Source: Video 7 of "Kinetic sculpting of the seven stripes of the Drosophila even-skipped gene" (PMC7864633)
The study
The authors film transcription of eve, a patterning gene driven by several separate enhancers, in single nuclei of living Drosophila melanogaster embryos, and analyse how transcriptional bursting varies in space and time.

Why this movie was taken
It is one of 11 data movies, each covering part of the eve expression domain; this one covers a posterior part of it. No mutant or drug is used. The father supplies a BAC with the eve regulatory region, its coding sequence replaced by MS2 stem loops and the yellow gene; the mother supplies MCP-GFP and histone-RFP. Red: histone-RFP, nuclei. Green: MCP-GFP, which binds the MS2 loops; a bright spot marks nascent transcripts at the transgene locus. Single panel, maximum projection of 21 confocal planes 0.5 µm apart, 63x objective, one stack every 16.8 s. The long image axis follows the anterior-posterior axis; which end is anterior is not labelled. The printed clock gives minutes of nuclear cycle 14 (nc14), from 0.00 to 50.46. Field about 203 x 51 µm; scale bar 10 µm.

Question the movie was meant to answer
When and where along this part of the embryo is the eve reporter transcribed during nc14, and does that change over time?

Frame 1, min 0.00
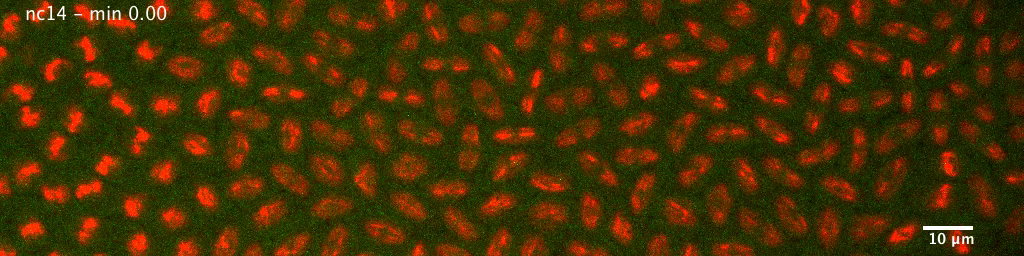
This is the syncytial blastoderm of a fly embryo, where nuclei share one cytoplasm just beneath the surface. Known work shows that in each nucleus, separate eve enhancers read local concentrations of activators and gap-protein repressors such as Hunchback, Giant, Krüppel and Knirps, and together produce seven stripes across the embryo. Here the paternal reporter replaces the eve coding sequence with MS2 loops and yellow. Polymerases transcribing it carry looped RNA that gathers maternal MCP-GFP into a spot, so spot brightness follows nascent RNA at the locus, not accumulated Eve protein. The movie will test which posterior nuclei switch the reporter on, when, and for how long.

At clock zero the nuclei are still in the mitosis that ends cycle 13. Histone-RFP marks condensed chromosomes, compact at one end of the field and drawn into elongated figures, some with paired bars, elsewhere. That gradient fits a mitotic wave, with probable metaphase at the compact end and anaphase beyond, though one frame cannot settle the order. The wide spacing suggests most sisters have not yet moved apart. No reporter spots are evident, as expected because mitotic chromosomes are largely transcriptionally silent. MCP-GFP is diffuse, so the detector is present but has no discernible nascent RNA to gather on.

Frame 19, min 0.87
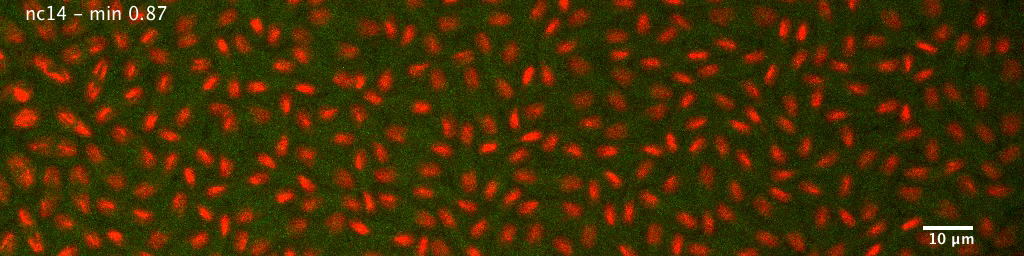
The nuclei finish dividing, and the previous note's uncertain order is now settled. The compact end was the late one: over most of the field, sister chromosome sets separate within the first 0.3 min, while metaphase-like figures at that end open into paired sets only over the following half minute. A few are still dividing there at 0.87. Such waves are known to come from Cdk1 activity coupled through the shared cytoplasm, and anaphase begins when cohesin is cut and spindles pull sisters apart. Because these waves often run from the poles inward, the late end is probably nearer mid-embryo, hence anterior, but that is a guess.

The field now holds nearly twice as many, smaller chromatin masses, with sisters several micrometres apart. Histone-RFP remains dense and elongated, consistent with telophase before full decondensation. MCP-GFP still forms no clear spots, so no reporter transcription is detectable as nc14 begins.

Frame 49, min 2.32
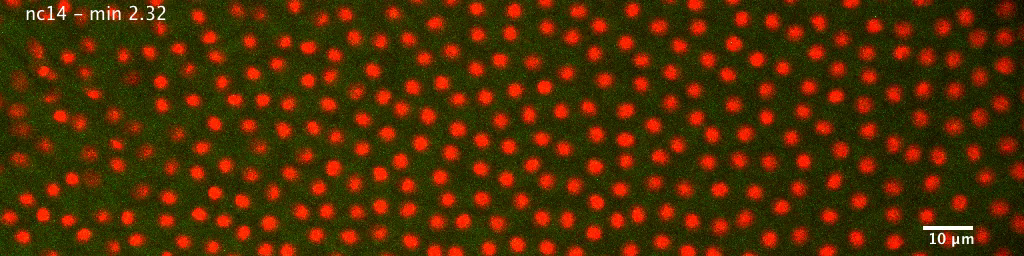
The daughter nuclei leave mitosis, and the wave carries through this step too. Over most of the field, the elongated telophase chromatin rounds into compact balls by about 1.45 min. At the late end, sister sets are still separating around 1.16 min, and some remain elongated at 2.03; even at 2.32 a few have not rounded. At the opposite end, nuclei already look slightly larger and softer-edged, consistent with earlier decondensation. Falling Cdk1 activity probably drives this, letting nuclear envelopes reseal around the chromatin, though no envelope marker is present.

From about 1.2 min the whole array also begins to move toward the early-dividing end, accelerating to nearly 2 µm per 17 s stack in the late half and about half that at the early end. Late-dividing spindles and asters pushing on the shared cytoplasm could cause this, but none is labelled. Paired sisters meanwhile lose their obvious pairing and settle into fairly even spacing.

MCP-GFP still forms no convincing spots, even where nuclei rounded first. The reporter therefore shows no detectable transcription yet: polymerases must load and transcribe the MS2 loops before a spot can appear.

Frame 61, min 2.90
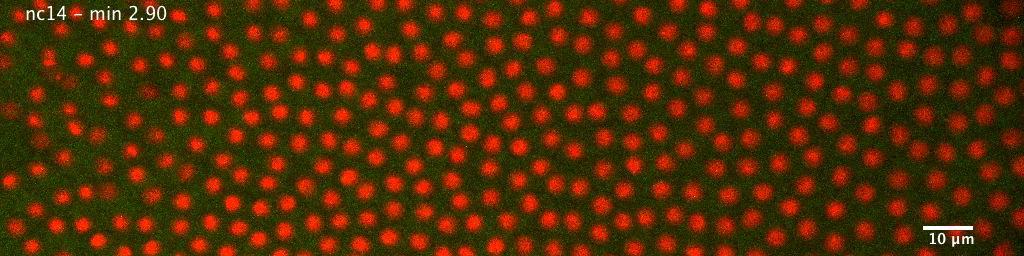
The newly formed nuclei are swelling and opening their chromatin. Across the field the compact histone-RFP balls become broader, dimmer and grainier, as expected when the same histone spreads through a larger volume. The wave's order persists: nuclei at the early end are largest and softest-edged, while those at the late end stay smaller, with a few still irregular. Nuclear import through resealed envelopes probably drives the swelling.

The nuclei keep moving together toward the early-dividing end, now past their peak speed. Those in the late half travel roughly 3 µm in 0.6 min, those near the early end about 1 µm, so the array becomes more crowded in between. That gradient argues against simple drift of the whole embryo. In other studies, late-dividing regions push already divided neighbours away and the array later returns; this may be that push, with spindles and cortical actin as likely contributors.

MCP-GFP still gathers into no convincing spot, so the reporter's transcription remains undetectable, even in the most decondensed nuclei.

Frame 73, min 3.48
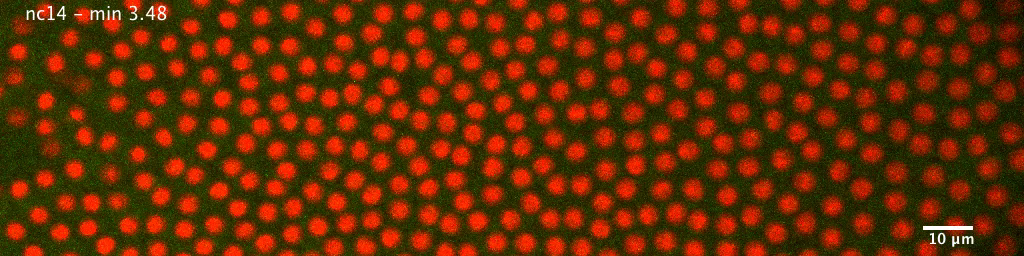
The nuclei keep swelling, and the late-dividing half is catching up: its nuclei grow from roughly 3.6 to 3.9 µm across and become rounder, and the last clearly irregular ones at that end mostly round up. Histone-RFP gets brighter even as the nuclei enlarge, so decondensation alone cannot explain the change. The gain is largest in the late half but appears across the whole field, so a change in imaged depth is as likely as import of histone-RFP from the maternal cytoplasmic pool. A few faint nuclei at the late end may still lie deep.

The array still shifts toward the early-dividing end in the late half, by about 1.5 µm, but slows from one stack to the next. Many late-half nuclei also move sideways. At the early end the motion has already stopped and begun to reverse slightly, by a few tenths of a micrometre, so the post-mitotic push is fading and the return starts where nuclei divided first.

MCP-GFP still shows no persistent nuclear spot, so reporter transcription remains undetectable.

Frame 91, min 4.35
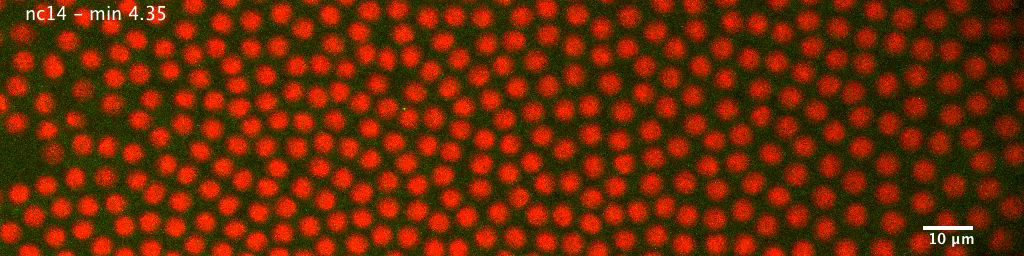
One nucleus, in the late-dividing half but away from its end, now probably begins transcribing the reporter. By 3.77 min an MCP-GFP spot appears at its edge and follows it through 4.35, becoming more distinct. Persistence on the same side of a moving nucleus favours nascent RNA at the single transgene locus over noise, although the spot touches the outside of the histone-RFP disc, so a cytoplasmic MCP-GFP clump is not yet excluded. Its neighbours show no comparably persistent spot, so any onset is not synchronous; stochastic promoter activation after mitosis could explain that.

Nuclei still swell, many reaching about 4.3 µm. The array's return spreads from the early end: mid-field nuclei move roughly 2 µm toward the late-dividing end after about 3.77, while those at that end turn last and barely move. This probably reflects elastic recoil of the shared cytoplasm and cortex.

Histone-RFP dims and then recovers across the whole field at once while swelling continues, so these changes probably follow imaged depth rather than import.

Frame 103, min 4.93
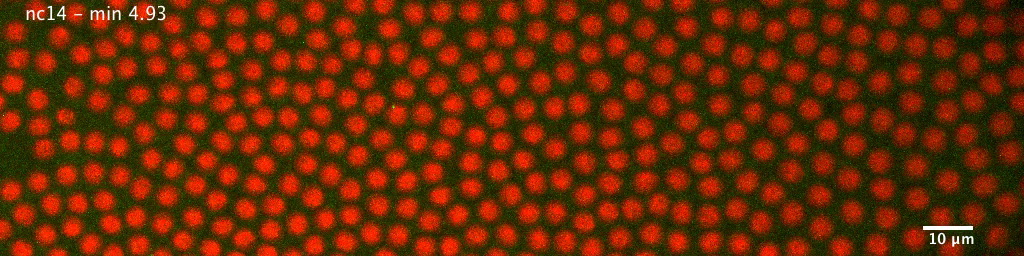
The candidate transcribing nucleus keeps its MCP-GFP spot, which strengthens the case that it is making reporter RNA. The spot stays on the same edge while its nucleus travels about 2 µm, and is at its clearest around 4.64 min. A locus held near the envelope would behave this way, although a clump stuck outside the nucleus still could. No other nucleus shows a spot that lasts between stacks, so any activation remains isolated. Most promoters are probably still waiting for activators and polymerase to assemble.

The array's return now reaches the late-dividing end. Nuclei there move outward about 1.5 µm, those further into the late half about 2–2.5 µm, and those at the early end roughly 1 µm. This fits continued recoil, perhaps with some whole-embryo drift.

Several faint nuclei at the late end now approach their neighbours' histone-RFP brightness, probably as they settle nearer the surface. Elsewhere nuclei become slightly broader and dimmer, consistent with continued decondensation.

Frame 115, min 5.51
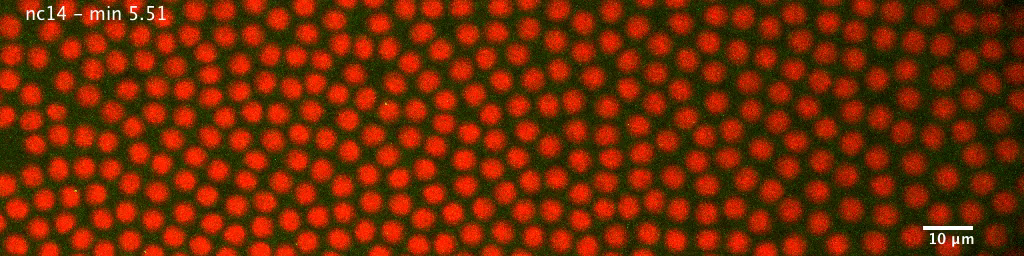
The candidate transcribing nucleus probably keeps its reporter on, though its output flickers. The MCP-GFP spot is barely detectable at 5.22 and returns on the same edge at 5.51, after the nucleus has moved about 1.5 µm. Only a few polymerases on the gene could explain such weak, uneven signal, but so could detection noise. A few faint points now also lie beside other nuclei, mostly in the late-dividing half. Most appear in only one stack, so they are possible onsets rather than established ones. No stripe or broad activation is visible.

The array's return continues but slows: in the late half it falls from about 1.3 to 0.8 µm per stack, while nuclei at the early end almost stop. This graded, decaying motion favours cortical and cytoplasmic recoil over whole-embryo drift.

Late-half nuclei swell only slightly further, to about 4.1 µm. Their histone-RFP brightens together with the rest of the field, so this probably reflects imaged depth rather than local import. One nucleus near the late end stays small, about 3.3 µm across, perhaps because it has not decondensed fully.

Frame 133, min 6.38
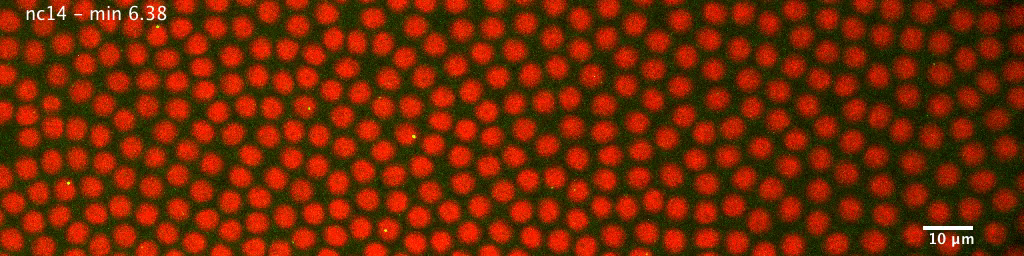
Reporter transcription is now switching on in several nuclei. About nine, eight of them scattered over roughly 65 µm of the late-dividing half, hold one MCP-GFP spot each through the last three stacks. One toward the late end shows nothing at 5.51, a faint spot at 5.80 and a brighter one at 6.09 and 6.38, as expected when successive polymerases load and nascent RNA accumulates. One spot per nucleus fits the single paternal transgene; most sit at nuclear edges but one overlies its nucleus, making cytoplasmic clumps unlikely as a general explanation. The original candidate stays faint.

Most neighbours remain silent, so each promoter probably fires stochastically, and no stripe is resolved. In the early-dividing half only one faint spot, just past mid-field, lasts that long, with a few faint new ones at 6.38, despite that half's head start. This hints that local regulators matter more than time since mitosis.

The array's return dies away: nuclei near the late end move about 1 µm, then 0.5, then almost nothing, consistent with damped recoil. Nuclear size changes little.

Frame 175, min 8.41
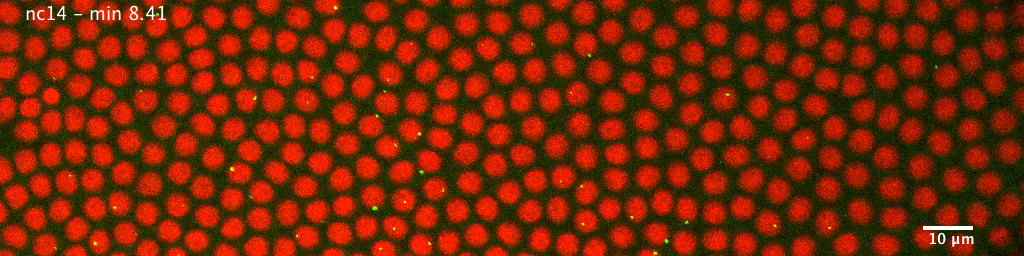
The reporter is now switching on widely: MCP-GFP spots rise from about 15 nuclei to roughly 45. One nucleus near mid-field shows the sequence: its spot is faint at 6.38, clear by 6.67, stronger by 6.96, and then stays on. A neighbour holds a spot from 6.67 onward, and another nearby starts only at 8.12. A fourth flickers in and out. Such staggered starts suggest that each promoter activates independently, with output rising as polymerases load along the gene.

The early-dividing half also becomes active, including a nucleus that keeps its spot from 6.67 on. Its earlier near-silence was therefore partly a delay, which weakens my earlier inference about local regulators. Spots crowd most in the late-dividing half on its mid-field side, but many silent nuclei lie among the active ones, so early activation is probably broad and not yet refined by gap repressors.

Near the late end, the small nucleus has an adjacent partner that also stops growing and looks dense. Traced back, the two are probably sisters from one of the last mitoses there. In other embryos, defective divisions leave sister pairs that are later lost from the cortex (PMC13197460).

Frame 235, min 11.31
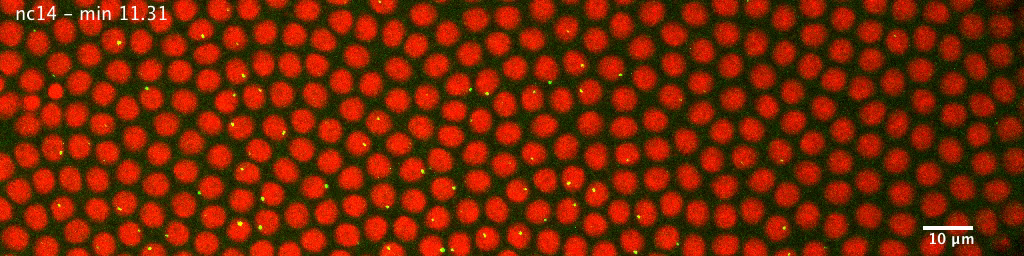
The reporter's transcription becomes both more widespread and stronger, with MCP-GFP spots rising from about 45 nuclei to roughly 75 and many becoming brighter. Just past mid-field, one nucleus stays on throughout. Two neighbours gain spots between 9.28 and 9.86 and keep them, while another is faintly on at 10.73 and brighter by 11.31. A nearby nucleus runs the other way, fading after 8.41 until its spot is lost by 10.73. Adjacent nuclei in probably similar regulatory surroundings therefore behave differently, as expected if each promoter switches stochastically between active and inactive states and polymerases clear the gene after loading stops.

Activity is also becoming regional. Spots multiply from the late-dividing half to just past mid-field, but toward the early-dividing end most isolated spots disappear, including one lost between 8.70 and 9.28. That partly revives the idea of local control: activators may be scarce there, or repressors stronger. Inactive nuclei still lie among active ones, so no stripe boundary is established.

The two dense sister nuclei near the late end slowly shrink while their neighbours keep enlarging, so they are condensing rather than merely lagging.

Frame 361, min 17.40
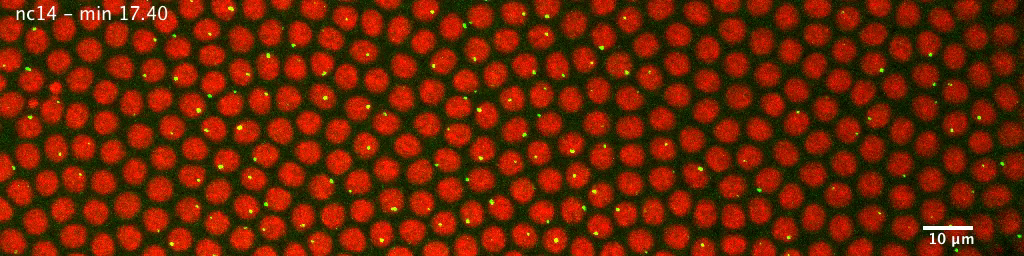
The reporter now fires in many more nuclei, with MCP-GFP spots rising from about 75 to roughly 138 of some 300, mostly by recruiting new nuclei. In the late-dividing half near mid-field, one nucleus starts by 13.34, two neighbours by 15.37 and another by 16.24, and all four keep their spots through 17.40. A neighbour active from the start weakens after 14.21 and is lost by 17.40, while another turns on by 14.21, stays strong to 16.24, then fades. Steady recruitment with individual decline fits bursting promoters, probably as activators build up.

Transcription also returns toward the early-dividing end, where scattered spots accumulate from about 13 minutes. Its earlier silence was therefore not lasting repression. Between this group and the broad active region lies a sparser zone, perhaps an emerging gap between stripes, but still without a sharp edge.

The two condensed sister nuclei near the late end shrink to well under 3 µm, each staying dense. One appears to carry an MCP-GFP spot from about 13 to 14.8, so a condensing nucleus probably still transcribed the reporter. They may be dying or being expelled from the surface layer.

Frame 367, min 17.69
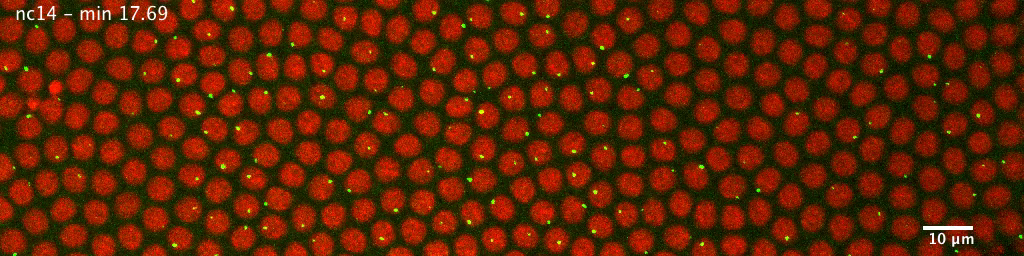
Reporter transcription holds nearly steady over this single 17 s stack: of about 138 active nuclei, 127 remain on, and nearly all gains and losses are weak. Close to the early-dividing end, the same six nuclei keep their MCP-GFP spots at the same positions, one a little weaker, another slightly stronger. That is expected: a polymerase probably needs a couple of minutes to cross a reporter of this length, so nascent RNA smooths out faster promoter switching. One faint new point in a neighbouring nucleus is too brief to call an onset. The persistence confirms that activity near this end is real, not scattered noise, and the sparser zone beside it remains.

Two of these spots look double or elongated, one in both stacks. Replicated sister copies of the single transgene could produce this, but locus movement during the stack could too.

The two condensed sister nuclei near the late end look larger while normal nuclei dim in the same stack. The stack probably caught a slightly different depth, with the pair lying off the level of the layer.

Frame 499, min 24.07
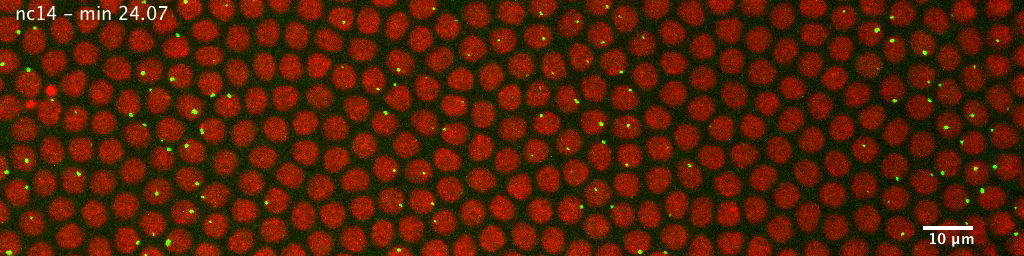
The eve reporter is shifting from broad activity towards stripes. Active nuclei fall only modestly, from about 138 to 120, but they redistribute: between the late-dividing end and mid-field, a formerly busy zone about 20 µm wide loses its MCP-GFP spots progressively and is almost silent by 24.07. The sparser zone next to the early end also empties, which strengthens its reading as an interstripe. Rising gap repressors probably shut off promoters there while polymerases already loaded run off, though loss of activator could do the same. The broad middle domain persists and may hold two unresolved stripes.

The early end strengthens instead. One nucleus there starts at 18.56, and another is faintly on at 21.75 and bright by 24.07. A neighbour loses its spot after 17.69, stays off to 21.75, then refires by 22.91, direct support for bursting. This band is probably stripe 7, if that end is posterior.

The two condensed sister nuclei persist, shrinking further to about 2 µm, as expected of nuclei being eliminated.

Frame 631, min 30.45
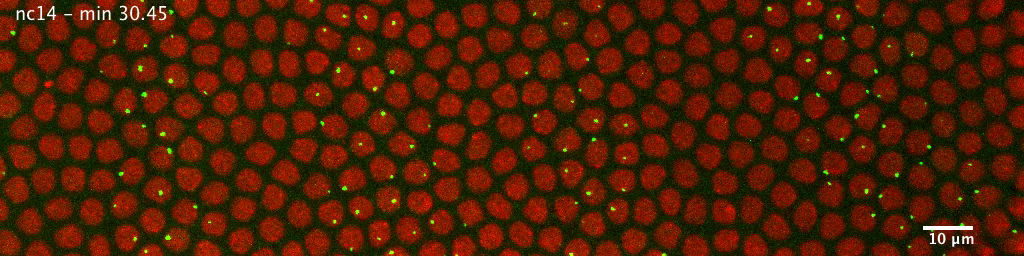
The eve reporter now resolves into four bands of active nuclei, confirming that the middle domain held two stripes: MCP-GFP spots leave a quiet zone in its centre. The study's companion promoter-state animation of this embryo assigns them to stripes 4–7, with stripe 7 at the early-dividing end, which is therefore posterior; their spacing of about 42, 42 and 55 µm fits.

At the very edge of the late end, about ten nuclei active at 24.07, probably the rear of stripe 3, are nearly all dark by 29.6. One with a strong spot fades by 26.10 and stays off; another peaks around 26.10, then dwindles over about three minutes until it is lost. A neighbour inside stripe 4 stays on throughout. Rising gap repressors probably block reinitiation while loaded polymerases run off.

The stripes also move. The early-end band recruits nuclei on its mid-field side and thins on the other, while the second band gains nuclei on its late-end side. The nuclei shift 1 µm or less, so this is switching, probably following anterior-moving gap domains.

Of the two condensed sisters, the smaller disappears by about 28, through breakdown or sinking.

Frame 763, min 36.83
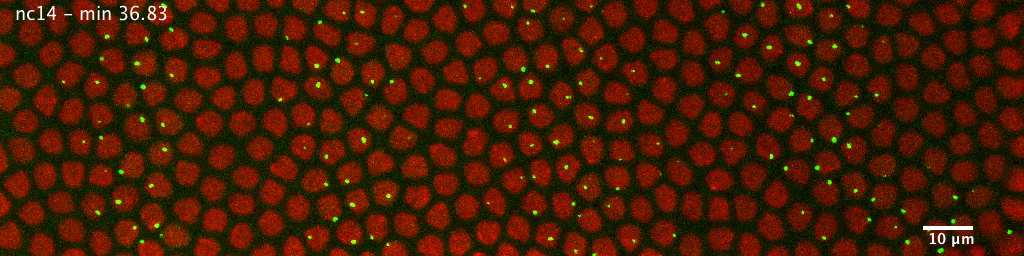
All four bands of eve activity sharpen and creep toward the late-dividing end, the anterior. On the outer flank of the early-end band, promoters shut down one by one. One nucleus fades steadily from a strong MCP-GFP spot at 30.45 to nothing by 35.67. Two neighbours fire late: one lights up by 32.48 and is off by 36.83, and the other builds to about 34.5, then dwindles to a trace. Repression there therefore probably lowers the chance or length of bursts before ending them, though loss of activator could act similarly. One strong nucleus still holds out.

On the opposite flank, nuclei that were silent at 30.45 now transcribe. The other bands also gain nuclei on that side, and some thin behind; active nuclei rise from about 115 to 143. Nuclei move only about 2 µm at most, so the shift is mainly switching, again consistent with moving gap domains, which are known to shift pair-rule stripes anteriorly (PMC5633203).

The remaining condensed sister nucleus, by then about 1.5 µm across, vanishes at about 31, through breakdown or sinking.

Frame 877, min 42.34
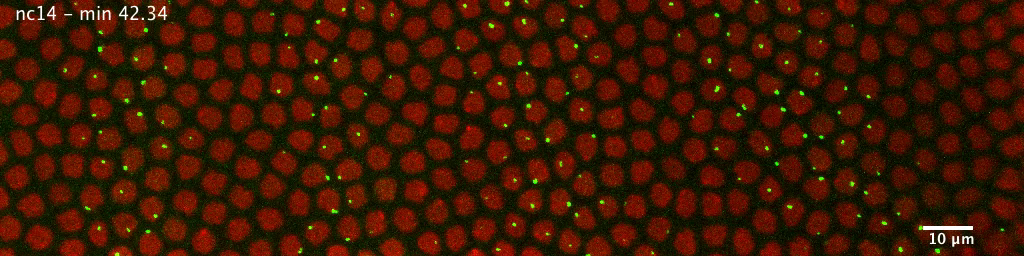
The eve stripes keep moving toward the probable anterior, and the interstripe between the early-end band and its neighbour shows both halves of the process. On the neighbour's rear flank, promoters shut down one after another. One nucleus with a strong MCP-GFP spot at 36.83 dwindles to nothing by about 39.4, a second goes dark by 40.31, and a third leaves only a trace before disappearing. Fading over a few minutes fits loaded polymerases running off after initiation fails, probably under rising gap repression.

Across the same gap, the early-end band's leading flank switches on. One nucleus nearly falls silent at 38.57–39.44, then refires by 40.31 and becomes very bright; another gains a lasting spot by 39.44. The locus can therefore recover from a quiet period when the local inputs favour activity, so silence alone does not mean repression.

Nuclei here drift up to about 2 µm in the same direction, which contributes to the shift, but neighbours exchanging on and off states show that switching drives it too.

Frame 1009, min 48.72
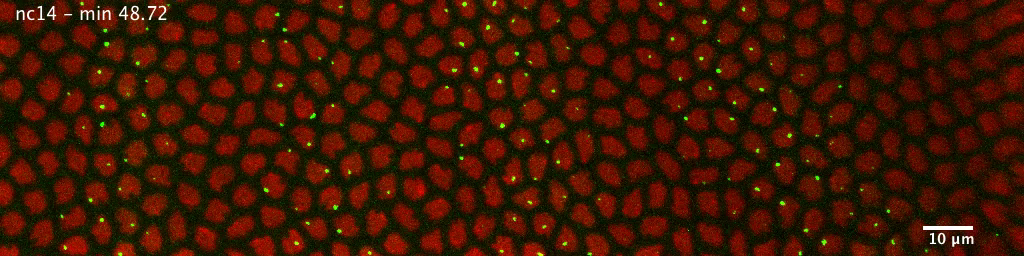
The four eve stripes stay active and keep edging toward the probable anterior, while the nuclei beneath them begin to deform. At the leading flank of the late-end stripe, one nucleus shows a faint MCP-GFP spot by 44.37, brightens at 45.53, then falls silent by 47.56, a single brief burst ahead of the stripe. Another nearby starts at 47.56 and is still on. Inside the stripe, one locus weakens at 45.53–46.40 and recovers strongly by 48.72, so promoters keep bursting even where the stripe is established. Rear flanks thin, most clearly in the early-end band, probably through continuing gap repression.

Histone-RFP outlines, nearly round at 42.34, become indented, angular or stretched, most obviously after 46.40. At the early end nuclei also crowd together and slant. Nuclear-envelope lobing is known during cellularisation and may contribute, but crowding and slanting suggest tissue forces near gastrulation. Mid-field and early-end nuclei also drift toward the probable anterior, so not all stripe movement is switching.

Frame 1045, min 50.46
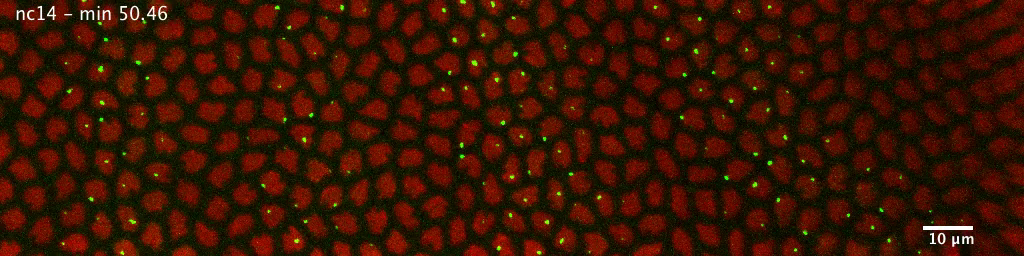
The four eve stripes hold their pattern to the end of the recording, while individual promoters inside them keep changing output. In the late-end stripe, one locus weakens to a trace by 49.59 and recovers by 50.17. A neighbour at the rear loses its MCP-GFP spot by about 49.88. On the leading flank a moderate spot strengthens, and two nuclei silent at 48.72 light up at 50.17, so the anterior advance still recruits new nuclei. The brightest loci stay on throughout. Local regulators thus probably set how often a promoter fires, while bursting leaves the output of each nucleus uneven.

Nuclei near the early end shift roughly 1 µm toward the probable anterior, but those at mid-field and the late end barely advance along that axis. This uneven movement favours local tissue deformation, perhaps the start of gastrulation, over whole-embryo drift.

Across nc14, reporter activity therefore went from absent to scattered, then broad, then four bands, stripes 4–7, which crept anteriorly mainly as nuclei switched on and off.

